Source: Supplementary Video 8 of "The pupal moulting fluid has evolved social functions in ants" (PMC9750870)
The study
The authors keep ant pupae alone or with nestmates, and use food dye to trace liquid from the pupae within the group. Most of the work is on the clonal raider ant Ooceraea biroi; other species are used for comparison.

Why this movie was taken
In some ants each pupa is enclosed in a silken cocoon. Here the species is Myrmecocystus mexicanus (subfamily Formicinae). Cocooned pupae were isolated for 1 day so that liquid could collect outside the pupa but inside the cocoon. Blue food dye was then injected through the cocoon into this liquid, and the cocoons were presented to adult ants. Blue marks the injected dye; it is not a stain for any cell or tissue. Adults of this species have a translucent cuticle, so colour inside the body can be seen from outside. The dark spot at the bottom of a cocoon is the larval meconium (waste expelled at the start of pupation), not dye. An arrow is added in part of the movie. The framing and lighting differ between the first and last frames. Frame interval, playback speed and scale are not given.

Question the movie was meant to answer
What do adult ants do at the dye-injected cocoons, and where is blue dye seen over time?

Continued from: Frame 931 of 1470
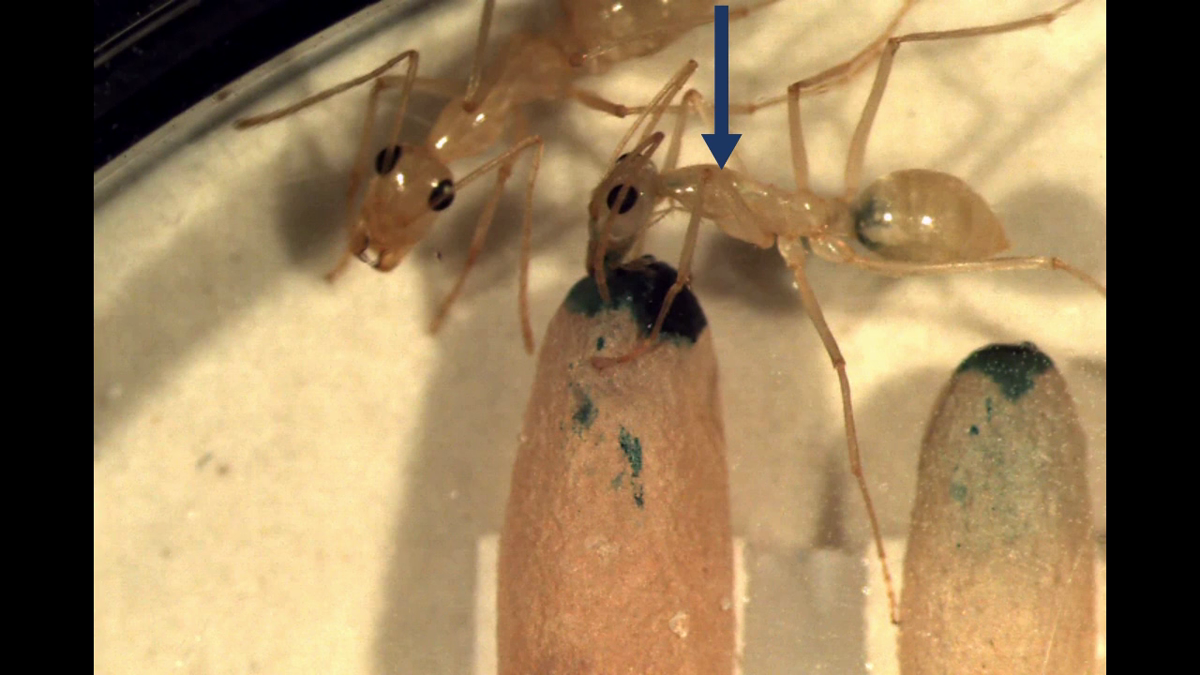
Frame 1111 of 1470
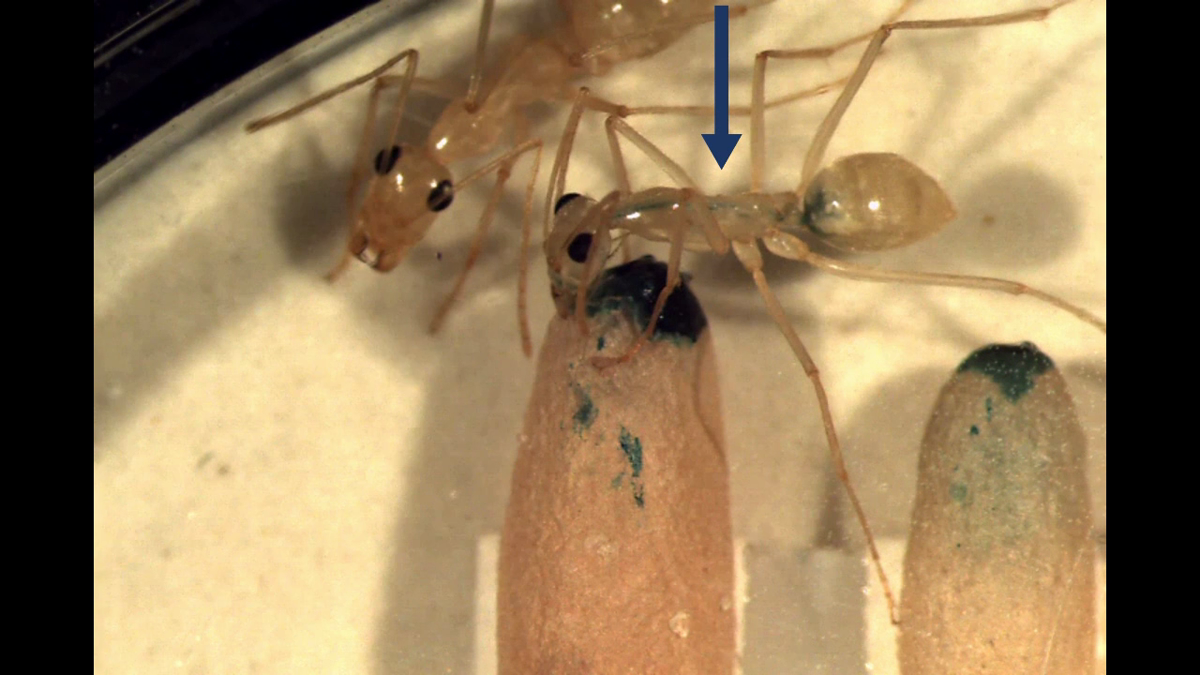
The worker is now swallowing the dyed liquid: a thin dyed line appears along the inside of its thorax, the path of the oesophagus, while it works at the cocoon cap. The line shows first behind the head, then farther back toward the waist, and later in both regions. That order fits the pharyngeal pump sending successive draughts backward to the crop. Body rotation could reveal parts of the line, and regurgitation could also fill the oesophagus, but the front-to-back order and mouth contact favour intake.

The worker briefly raises its mouthparts, presses its head back over the cap, then shifts to the cap's far margin, while its hind feet stay largely planted. Dye lingering in the thorax after the mouth lifts suggests that liquid is still in transit or coats the gut lining.

The dyed front of the gaster does not clearly enlarge, so the volume gained is probably small. The second worker stays nearby without joining and shows no dye. Drinking is now well supported, but it may be from leaked liquid rather than through intact silk.

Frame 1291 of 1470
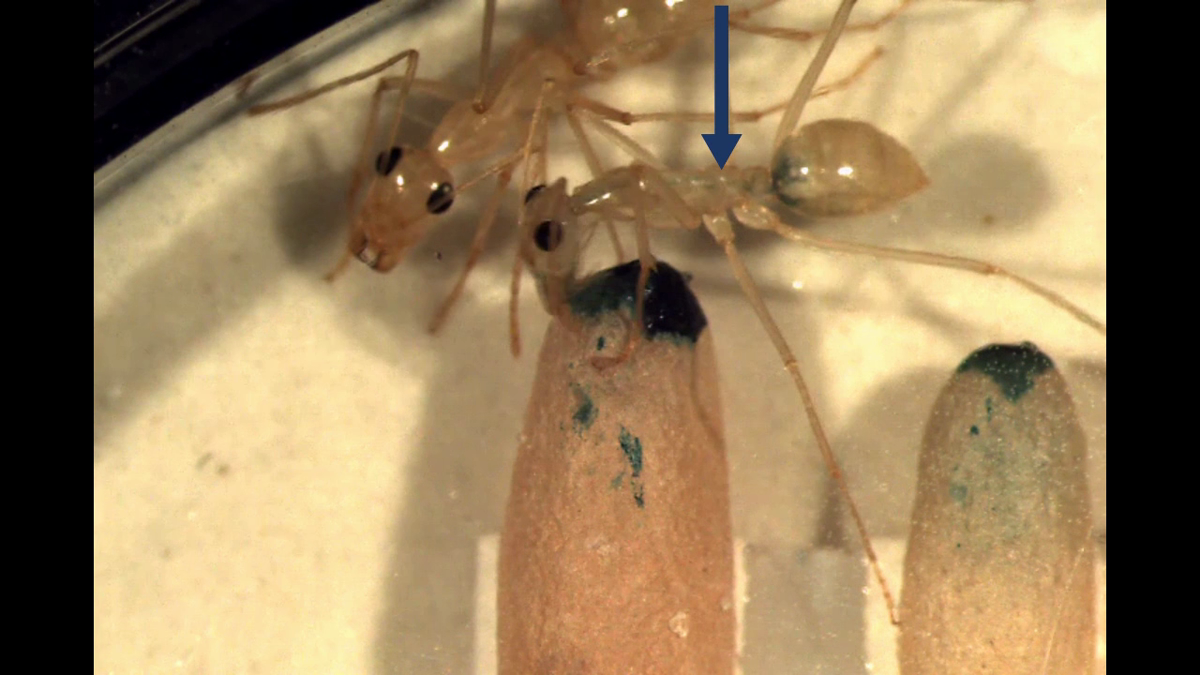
The worker swallows in separate draughts: the dyed thread along its thorax empties and then reappears. It is distinct through the middle and rear thorax early on, largely gone by mid-interval, then visible behind the head and finally, more faintly, nearer the waist. This repeat of the front-to-back order strengthens the case for intake over regurgitation. It also suggests that the oesophagus clears between draughts, probably by peristalsis, rather than simply staying stained, although body tilt could hide part of the thread.

The worker keeps its mouthparts at the cap throughout, working from the far margin across the near face and back while one hind foot stays on the neighbouring cocoon. Such shifts would let it collect liquid from fresh silk. The cap's worked side looks less glossy at the end, perhaps because a surface film was licked off, but the head's shadow could do the same.

The lower dye patches and the crop's dyed area change little, so each draught is probably small. The second worker still does not feed.

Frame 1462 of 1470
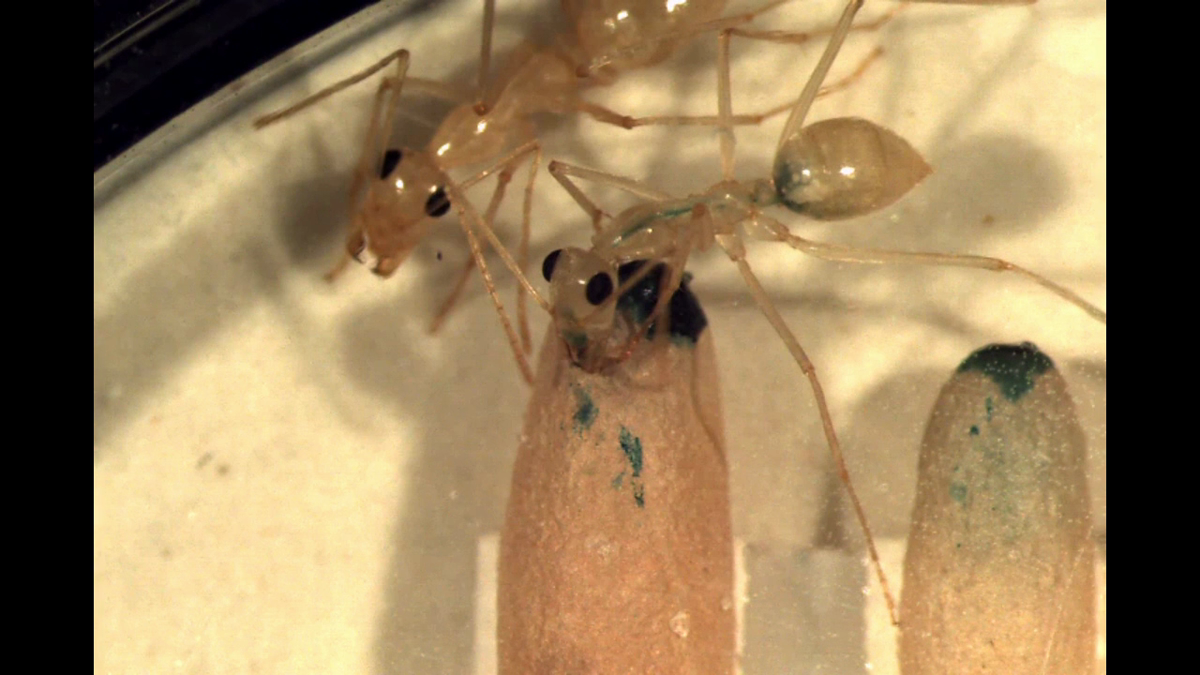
The worker takes in at least one more draught and then moves its mouth to fresh silk. While it holds its mouthparts at the cap's far margin, a thin dyed thread runs through the middle and rear thorax, strengthening a little at first and then persisting. A denser piece then appears farther forward before the head moves, so it is not explained by that turn alone; it probably marks a new draught entering behind the last. The head next swings to the near face, mouthparts just below the cap, over a puckered spot with a speck of dye, possibly a puncture where liquid seeps out. The thread becomes clearest in this interval after the swing, though the turned thorax probably exposes more of it, and the lower face is tinted around the mouth.

The crop's dyed area still does not clearly grow, so intake in this clip remains unmeasured. The second worker briefly opens its mandibles but neither feeds nor receives liquid mouth-to-mouth.

Together, the frames support adults drinking cocoon liquid into the crop; passage through undamaged silk and sharing with nestmates remain unshown.

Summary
A cocooned *Myrmecocystus mexicanus* pupa cannot feed or clean itself, so liquid it releases should collect inside the silk. Workers can lick up liquid they reach; the pharyngeal pump drives it along the oesophagus to the crop, the social stomach in the front of the gaster.

In part 1 (frames 37–865), one worker explored a row of cocoons and worked with its mouth end at the meconium ends of two: one at about frames 112–370, another at about 511–865, trying several sides of each. A third got a brief approach near frame 495. It opened none, and its gaster showed no distinct dye.

Part 2, after the title card (frame 868), is a separate scene. Two cocoons had dye-stained ends and did not change before ants appeared (frames 901–928). From frame 931, a worker with dye already in its crop worked at the larger cocoon's dyed cap. Through frame 1462, a dyed thread repeatedly appeared, faded and reappeared along its thorax, fitting swallowing in draughts. The crop's dyed area did not clearly grow. A second worker stayed nearby without feeding.

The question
The movie answers this partly. Adults bring their mouthparts to cocoons, and at least one very probably drinks the dyed liquid. Dye is on the cocoon ends at frames 901–928, in a feeding worker's crop at frame 931, and along its oesophageal path from about frame 946 to 1462, most clearly at about 1006–1045 and again at 1447–1462. The usual front-to-back order favours swallowing over regurgitation.

Part 1 (frames 37–865) shows contact without clear uptake. The first filling of the crop was not filmed, and leaked dye on the silk means passage through undamaged silk is unproven. Mouth-to-mouth sharing was not seen, and the worker's intake cannot be measured.

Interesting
1. The oesophageal thread in the middle thorax largely clears and refills while the mouth stays at the cocoon. The worker may swallow boluses as liquid gathers in the mouth, with seepage setting the pace; formicine ants usually suck and switch to licking when a drop is too small (PMC10577024). I am moderately sure, since body tilt hides part of the thread. Timed side-view filming, with dye offered as a free drop and through silk, would test this.

2. In part 1, sustained mouth contact falls mainly at the meconium end, opposite the pupal eyes. Liquid or odour may be concentrated there, or that end may simply be easiest to reach. I am unsure, with one worker seen. Reversing cocoons and comparing dyed, undyed and washed ones would separate these.

3. One worker feeds while its neighbour, which shows no dye in its visible parts, does not, despite standing beside the same cocoon. Workers may differ in hunger, age or brood-care role, or the feeder may block access. This is a guess from two ants. Marked workers of known age and feeding state, tested singly and in pairs, would show which matters.

